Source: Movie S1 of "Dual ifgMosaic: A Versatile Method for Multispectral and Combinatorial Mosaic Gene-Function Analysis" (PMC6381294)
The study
The authors build DNA constructs, cell lines and mice in which different cells of one tissue express different genes, each linked to its own fluorescent proteins, so that cells can be compared side by side.

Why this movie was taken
It belongs to early tests of dual reporter constructs. Cultured HEK cells carry different constructs (apparently numbers 4-6), each encoding a membrane-tagged (Mb) fluorescent protein, a histone H2B-tagged one marking chromatin/nuclei, and a gene of interest; the text does not name the genes. Live confocal imaging used three laser lines (458, 488 and 546 nm) and five detector settings, merged into one colour panel. Which display colour is which protein or construct is not stated. Methods give tile scans and 3D acquisition with a 20x objective at 37°C, every 15 min for 16 h, for both movies; the file has 72 frames, so exact timing is unsure. No clock or scale bar is visible in the supplied frames. File matched to Movie S1 by citation and file order.

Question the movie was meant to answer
Can cells carrying different constructs be told apart and followed in one field, and how do their shape, movement and division compare?

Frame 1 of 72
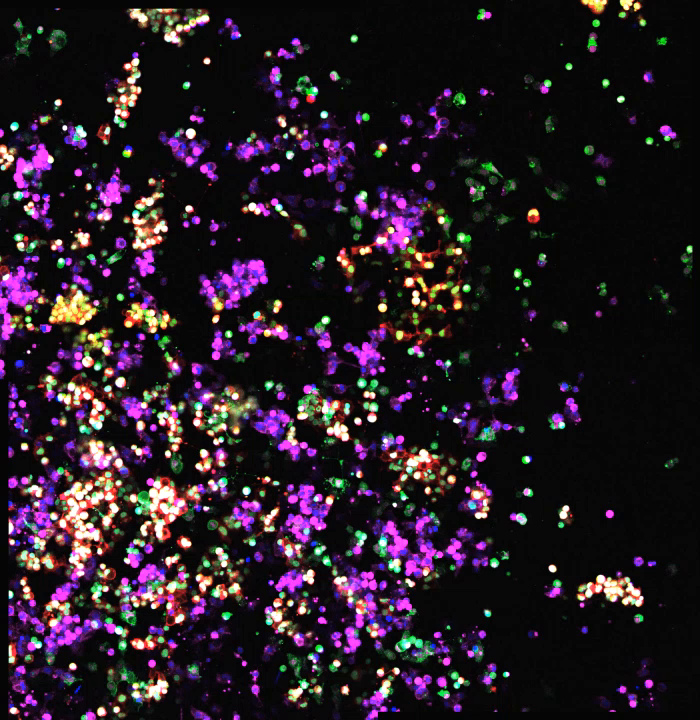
HEK cells, an adherent line derived from human embryonic kidney, are growing here as a mosaic in which different cells carry different constructs. In each construct, a membrane-tagged protein outlines the cell body and its protrusions, H2B fusion protein incorporates into nucleosomes and marks chromatin, and a linked gene of interest may alter behaviour. Because all the cells share one dish and medium, differences in spreading, migration or division can be compared side by side, although the unnamed genes and undisclosed colour code prevent me from assigning any behaviour to a gene.

At the start, the population is already sorted into patches: many islands consist mostly of cells with one reporter combination, next to islands with another. That fits daughters staying beside their founder, as HEK cells commonly do, but selective adhesion or uneven seeding could also produce it. Brightness varies within islands, probably reflecting differences in expression or cell depth. Most islands are compact, with rounded, probably piled-up cells, while one forms an open network joined by membrane-labelled processes, and some scattered cells are flattened or elongated. Crowded areas border sparsely occupied substrate, leaving room to spread. Round cells could be mitotic, weakly attached or dying; one frame cannot distinguish these.

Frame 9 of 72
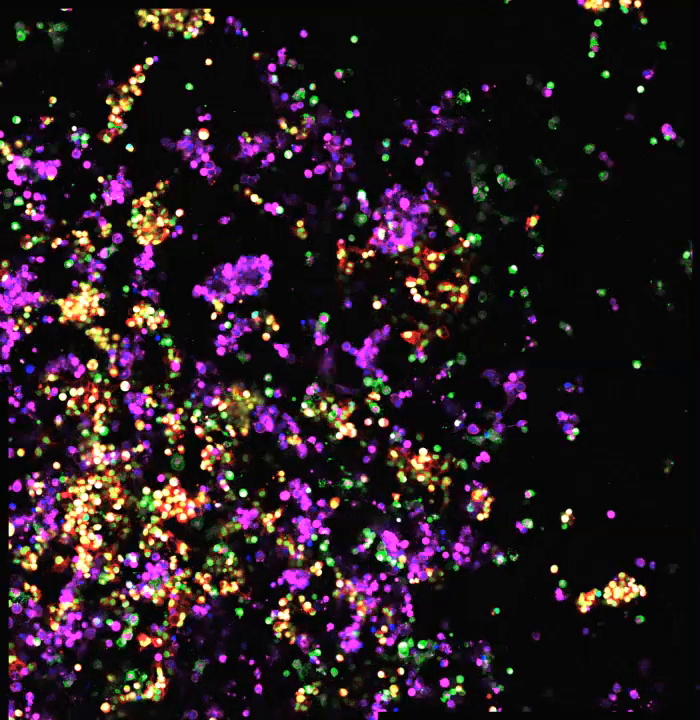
The HEK islands are reshaping in place rather than contracting or spreading together: labelled cells cover almost the same share of the dish throughout, while each island settles its own balance of neighbour adhesion, actomyosin tension and substrate grip. The large island in the upper left half stretches, its outline growing by about a quarter while its edge becomes smoother, as expected if edge cells gain ground but stay tightly joined. The string near the upper left edge also lengthens by about a third as a flat cell links onto its end. In contrast, a neighbouring island of another reporter combination draws into a rounder mass.

The isolated island near the sparse edge keeps its overall length, but its cells gather to either side of a thin spot, which parts late in the interval and leaves two clusters. HEK293 cells are loosely adherent (PMC7728786), so tension within each half probably overcomes the weakest junction; imaging stress could contribute. The open network begins to gather, but most of its membrane-labelled bridges persist.

The abrupt colour shift shared by many cells after the first frame is probably an imaging change, not a reporter switch. Divisions cannot be reliably followed at this scale, so clonal growth remains untested.

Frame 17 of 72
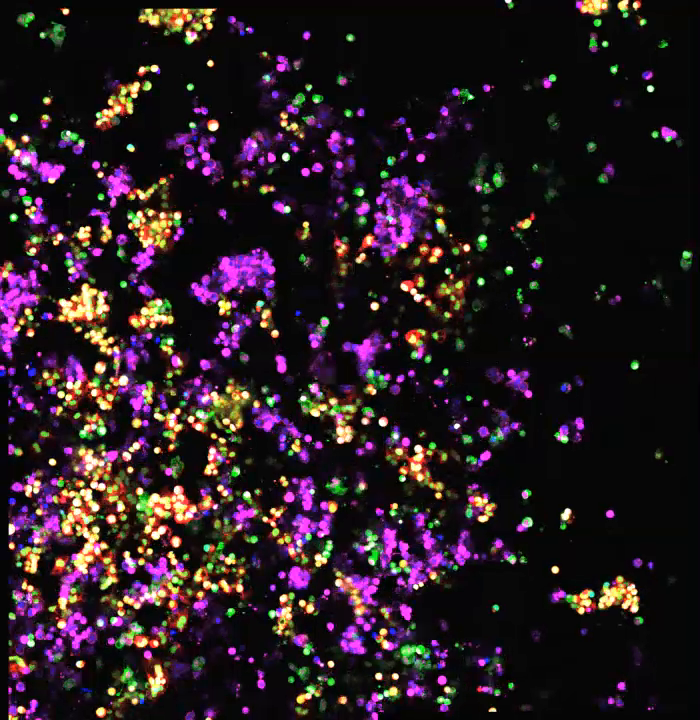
The HEK islands are loosening at some contacts and remaking others, as cell-cell adhesion and cortical tension keep pulling against grip on the dish. The string near the upper left edge folds over at its tip, and four differently labelled cells there come almost free while the body behind them shortens into a denser cluster. What remains of the open network gathers into separate clumps with fewer bridges. The large island keeps lengthening but loses its smooth contour and becomes more angular, with a lobe of cells at one end, suggesting that its edge cells are regaining some grip on the dish.

At the sparse edge, the two clusters left when the isolated island split come back into contact late in the interval, although the join is still thin at its end, so that break was not final. One differently labelled round cell moves across from a nearby pair to touch the end of this island, so contact between reporter combinations is possible, though adhesion is unproven.

In the crowded region, cells mostly jostle in place, probably held by their neighbours. Reporter patches persist, with no clear difference in motility between them; divisions remain unresolved.

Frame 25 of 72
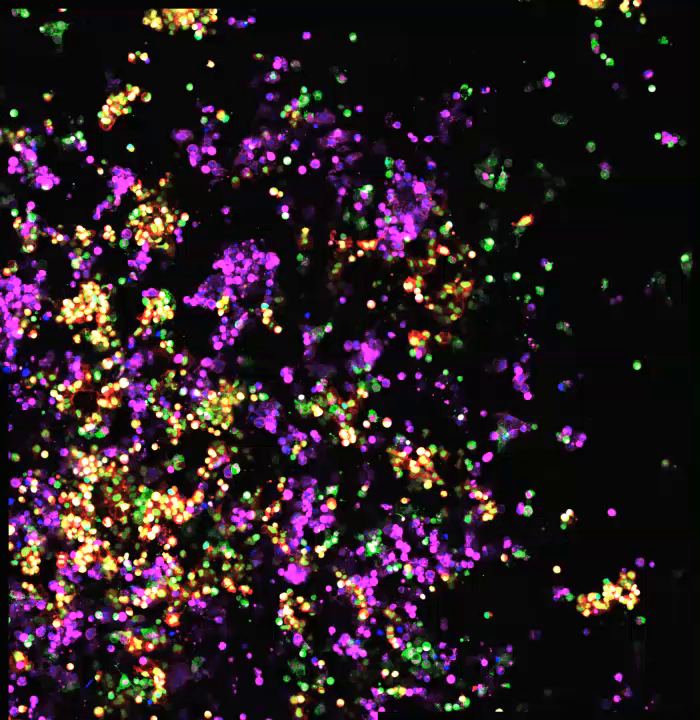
Some HEK islands are now shifting toward spreading, probably as cells strengthen their integrin-based grip on the dish while keeping contact with neighbours. The large island that had become angular loosens, mostly late in the interval: its packed mass opens into distinguishable round cells, and its lower side joins the trailing cells beneath it. Sharper focus may add to this separation, but the changed outline supports real rearrangement. At the sparse margin, a few isolated cells flatten into broader, angular shapes with membrane-labelled extensions, as expected when actin-driven protrusions find free substrate.

Contacts break and close as well. The four-cell tip of the upper left string detaches and drifts away as a unit, so its cells hold one another better than the string did. At the sparse edge, the rejoined island becomes a firm, continuous chain, while the differently labelled cell that had touched its end withdraws to its own neighbours.

A small mixed cluster just left of the large island draws into a rounder clump, while the neighbouring compact island barely changes. Local adhesion and crowding therefore seem to matter, though a construct effect remains possible. The opening of the large island could include proliferation, but no division can be followed with confidence.

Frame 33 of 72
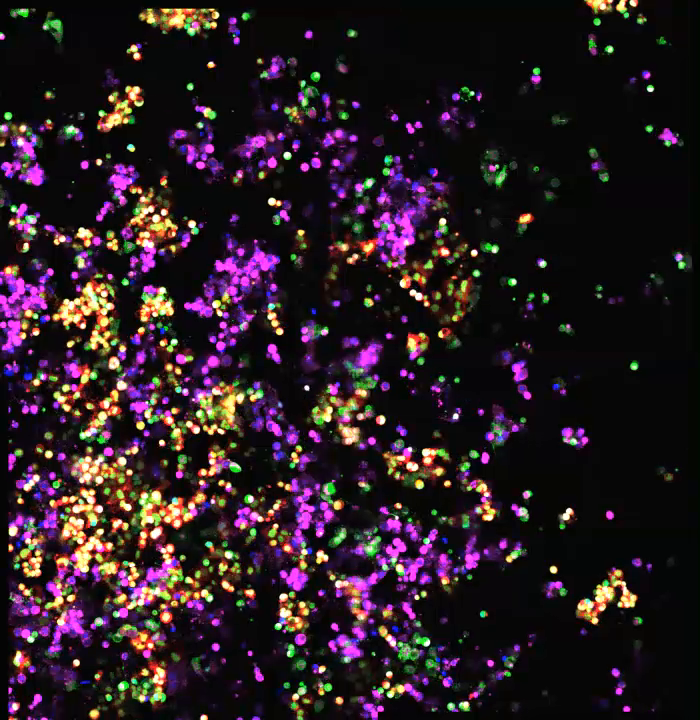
The HEK cells are now changing shape locally rather than spreading together, as each group's mix of neighbour adhesion, substrate grip and actomyosin tension shifts. The isolated island at the sparse edge bends gradually from a chain into an arch without breaking, so its cell-cell contacts hold while they reposition. Differently labelled cells near its end remain across a gap.

The large island stays loose, with an irregular lower edge. Some spreading reverses, however: an angular, flattened group in the sparse region draws into a compact cluster, probably by retracting its protrusions. The four cells that left the upper left string likewise tuck into a tight knot. Within the crowd, one round cell elongates around mid-interval and stays elongated, with no visible split into daughters, so it is probably spreading or polarizing rather than completing division.

Most reporter patches remain in place with little mixing. The mosaic can therefore be followed as groups, but these scattered changes show no consistent construct effect on movement or growth.

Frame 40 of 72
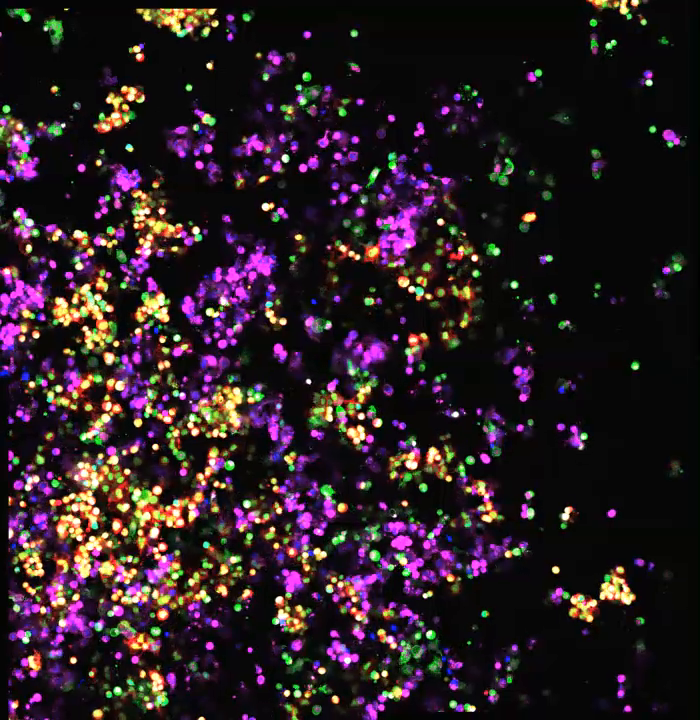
Adhesion and contractile tension are again pulling against each other within the HEK islands, and the weakest link gives way. The isolated arch at the sparse edge folds its free arm in against its peak to make a compact clump, while the link to the cluster at its other foot thins and parts around mid-interval. This is its second break, in about the same place as the first, so the earlier rejoining probably left a persistently weak junction. Tension within each half, with little grip on the substrate between them, would explain the split, though division or loss of cells at the junction cannot be excluded.

The large island does the opposite: its side lobe and trailing cells draw into a more continuous, oblique mass, so its loosening was partly reversible.

The elongated cell in the crowd rounds up early and remains single, with its probable chromatin signal still in one patch. That weakens the idea of stable spreading or polarization; it could be retracting, or rounding for mitosis, but no daughters appear. Reporter patches still hold their places, with no consistent construct difference.

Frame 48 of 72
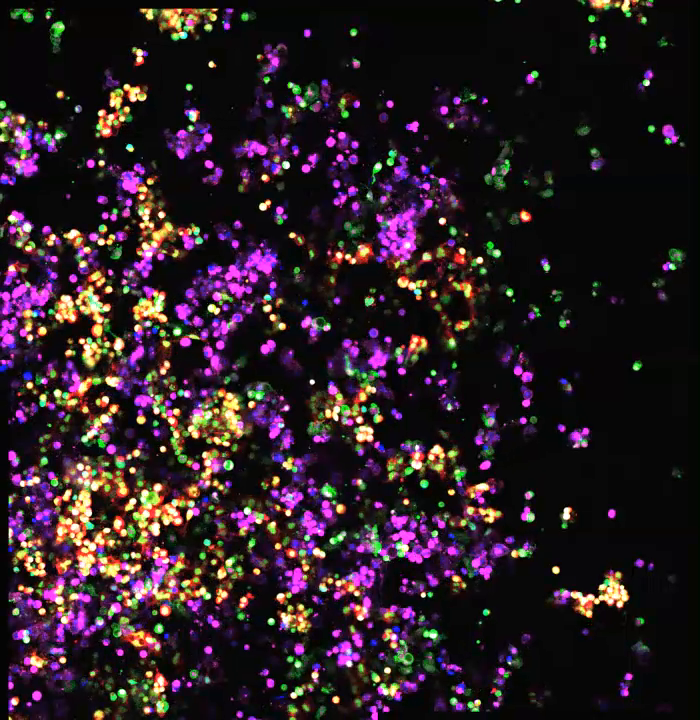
The two HEK clusters at the sparse edge come back into contact, so cell-cell adhesion again outlasts the break between them. A single cell bridges the gap around mid-interval, and the halves end as a continuous short chain. This second rejoining suggests a link that yields to contractile tension and then re-forms, probably because neither cluster moves far enough to lose reach of the other. An out-of-focus bridge during the break remains possible.

In the crowd, the cell that had elongated and rounded up shows the movie's most suggestive sign of division. Its single probable chromatin patch is replaced, within about half an hour, by two patches on opposite sides of the still-round cell. They persist without a cleavage furrow, so nuclear division without completed cytokinesis is possible, but so is rearrangement around a vacuole.

Elsewhere, the wedge-shaped mixed cluster gradually becomes rounder, as expected if cohesion draws its edges inward. In the former open network, membrane-labelled processes become clearer along a curved line of cells, suggesting that some bridges return; better focus could contribute. The large island keeps its loose, oblique form.

Reporter patches mostly keep their places, and opposite shape changes continue side by side without a clear construct effect. No division into two daughters is confirmed.

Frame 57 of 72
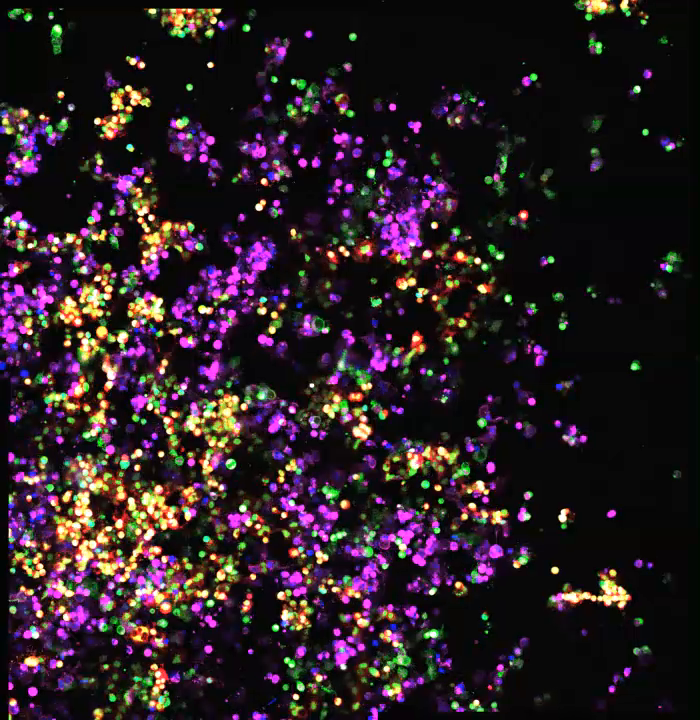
The rejoined HEK island at the sparse edge now holds together and remodels: its cells draw into a nearly straight, single-file bridge running into the clump at one end. The dip at the weak junction flattens gradually, with no lasting break. Contacts there are probably bearing tension between the two ends, pulling the link taut, although cells crawling along the substrate could align the same way. Differently labelled cells again abut one end.

Cells are also lost or rearranged. At the upper sparse margin, one large bright cell disappears within about half an hour while the cells touching it stay, so it probably burst or detached; focus alone would not spare its neighbours. Near the chain, a flattened, faint group resolves into two touching round cells, which could be a division or two overlapping cells rounding up. The dense core of the large island shrinks as cells come apart.

Elsewhere at that margin, a small group extends thin, branched membrane-labelled processes, probably gaining grip. The mixed cluster that had rounded up in the crowd becomes looser late in the interval, and in the former open network the returned bridges fade again, through retraction or a change in focus.

Reporter patches remain traceable, with no consistent construct difference and no division that can be confirmed.

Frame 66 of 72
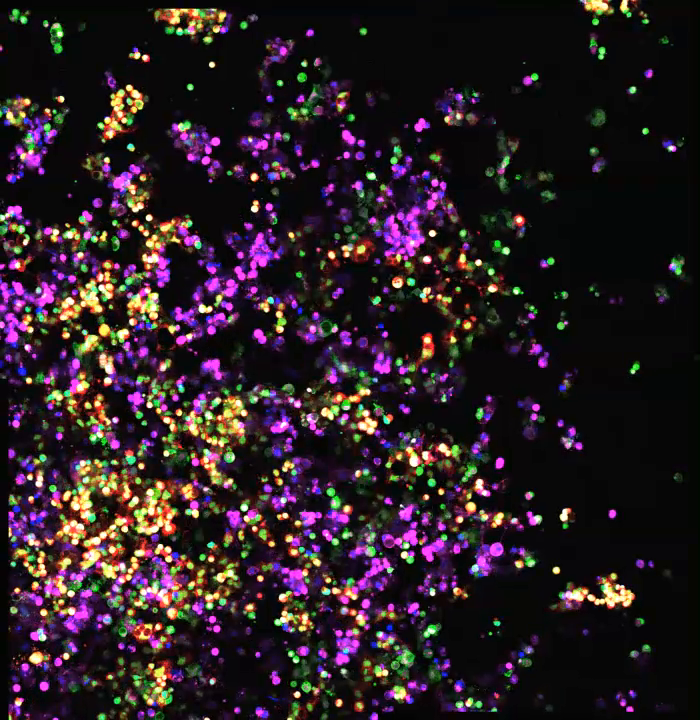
HEK cell junctions differ in whether they hold as groups pull together. At the sparse edge, the taut bridge bends and shortens markedly, drawing the clump at its end closer without a clear new break, so its once-weak link now survives shortening; actomyosin tension that outweighs grip on the dish could do this. In contrast, the string below the compact upper-left island thins around mid-interval: its upper cells gather into a clump, leaving a gap from those below.

The large island now comes apart. Its oblique mass thins to narrow strands, its dense core falls to less than half its area, and small labelled fragments lie among separated cells. Weaker cohesion, cells spreading into the surroundings or some cell death could each contribute.

In the former open network, cells line up along one side as the cell-poor space beside them widens, probably because they retract toward their remaining neighbours. In the crowd, a dark rounded space edged by thin membrane label becomes clear and persists; it could be a swollen cell, a vacuole or a gap bordered by stretched neighbours.

One isolated round cell at the sparse margin becomes two-lobed and stays paired. Division could explain this, but so could a second cell emerging from behind it. No division is confirmed, and no consistent construct difference appears.

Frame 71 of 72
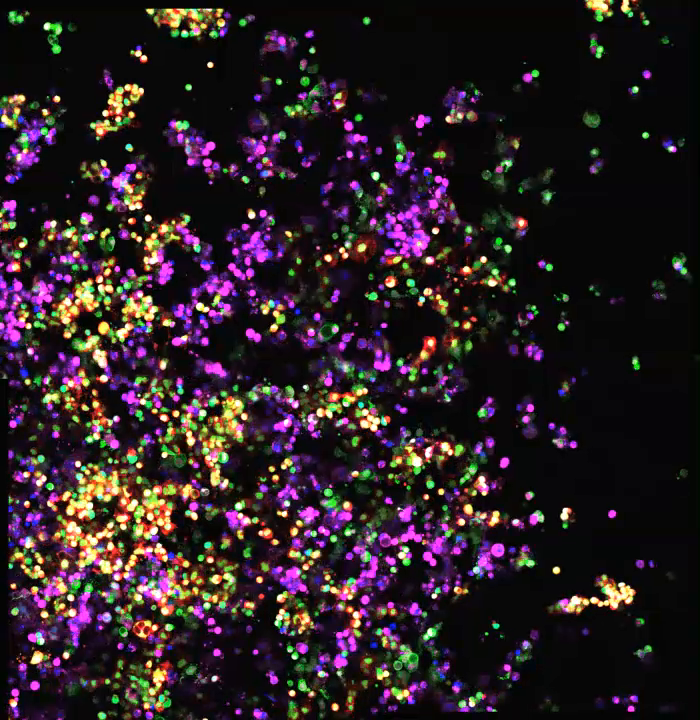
The HEK cells are still trading neighbour cohesion against substrate grip, and the sparse-edge chain settles rather than shortening further. A narrow, single-file neck of a few cells still joins its two ends near the junction that broke before. The neck holds without a break, so its contacts probably still bear tension while cells around it regroup.

Elsewhere, some cells regain grip on the dish. The compact upper-left island spreads sideways at its lower end, while its detached four-cell knot keeps the same four members, showing neither division nor loss. Near the former open network, one cell fans out membrane-labelled edges, and in the crowd another flattens with a pointed extension, as expected of actin-driven protrusion. The dark rounded space loses its distinct rim and becomes irregular, which favours a gap between shifting neighbours over a stable vacuole, though collapse or focus could look similar. The large island stays broken into loose strands and does not re-form.

Reporter patches remain distinguishable to nearly the end, so the mosaic can be followed as groups; differences in movement or division between constructs remain unproven.

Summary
These HEK cells form a mosaic of cohesive islands, where neighbour adhesion and probable actomyosin tension compete with grip on the dish. H2B fusion proteins mark chromatin, and membrane-tagged proteins reveal bodies and processes. Times below assume 15 min per frame; the 71 frames with cells then span 17.5 h, somewhat more than the stated 16 h, and the last frame is blank.

From frames 1-9 (0-2 h) islands reshaped without net contraction: the large upper-left island and a string near the edge lengthened, while another island rounded up. From frames 17-25 (4-6 h) the large island grew angular and loosened, and four cells left the string as a unit. The large island drew into an oblique mass by frame 40 (about 10 h), then came apart into loose strands by frames 57-71 (14-17.5 h). An isolated sparse-edge island split by frame 8, touched again from frame 14 and was firmly joined by 19, split again at 37, reconnected by 45-48, and stayed linked by a bridge and then a neck. Labelled cells cover roughly 15-25% more area by the end, and bright spots number about a fifth more, suggesting growth, although spreading, rising expression and focus could contribute. Adherent HEK293 cells in serum medium have been measured to double in about 43 h (PMC9485887), which would give about a third more.

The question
The movie answers this partly. Groups with different reporter combinations can be distinguished from frame 1 to frame 71, and isolated groups can be followed through shape changes. A knot of four differently labelled cells keeps its members from frame 19 to frame 71. Tracking is harder in the crowd, where cells overlap and the large island's dispersed cells lie among other labels. The colour shift after frame 1 also warns against identifying cells by hue alone.

Shape and movement can be compared only qualitatively: compaction, loosening and protrusion show no consistent construct effect. The area covered by cells labelled like the large island stays nearly constant, while that of cells labelled like the sparse-edge island grows by about 15-30%. This could be a difference in growth, loss, expression or signal crossing a display threshold, so it is a lead rather than a result. Division is not answered: three candidates appear (frames 41-43, 49-55 and 61-63), but none shows condensed chromosomes followed by two clear daughters. Unnamed genes and an undisclosed colour code prevent assignment of behaviour to any gene.

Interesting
1. The sparse-edge island repeatedly breaks and reconnects near one site (frames 8-48), then holds as a thin neck to frame 71. A weak but re-forming cell-cell contact under tension could explain this. I am confident of the sequence, less so of the mechanism. Cadherin imaging, laser cutting of the neck and blebbistatin would test it.

2. One crowd cell elongates, rounds up, and then shows two probable chromatin patches on opposite sides (frames 30-43) without splitting by frame 61, at least 4.5 h later. Nuclear division with failed or delayed cytokinesis is possible; a vacuole is the main alternative. The change is clear, the cause a guess. Higher-magnification H2B imaging would decide.

3. A few isolated round cells in the sparse region move less than half a cell diameter throughout (frames 1-71), while nearby groups remodel, and one large bright cell there vanishes at frames 51-53. The still cells may be dead, weakly attached, or dependent on neighbours for spreading; the lost one probably burst or detached. I am fairly sure of the events, unsure of the cells' state. Viability dyes and stronger matrix coatings would help.

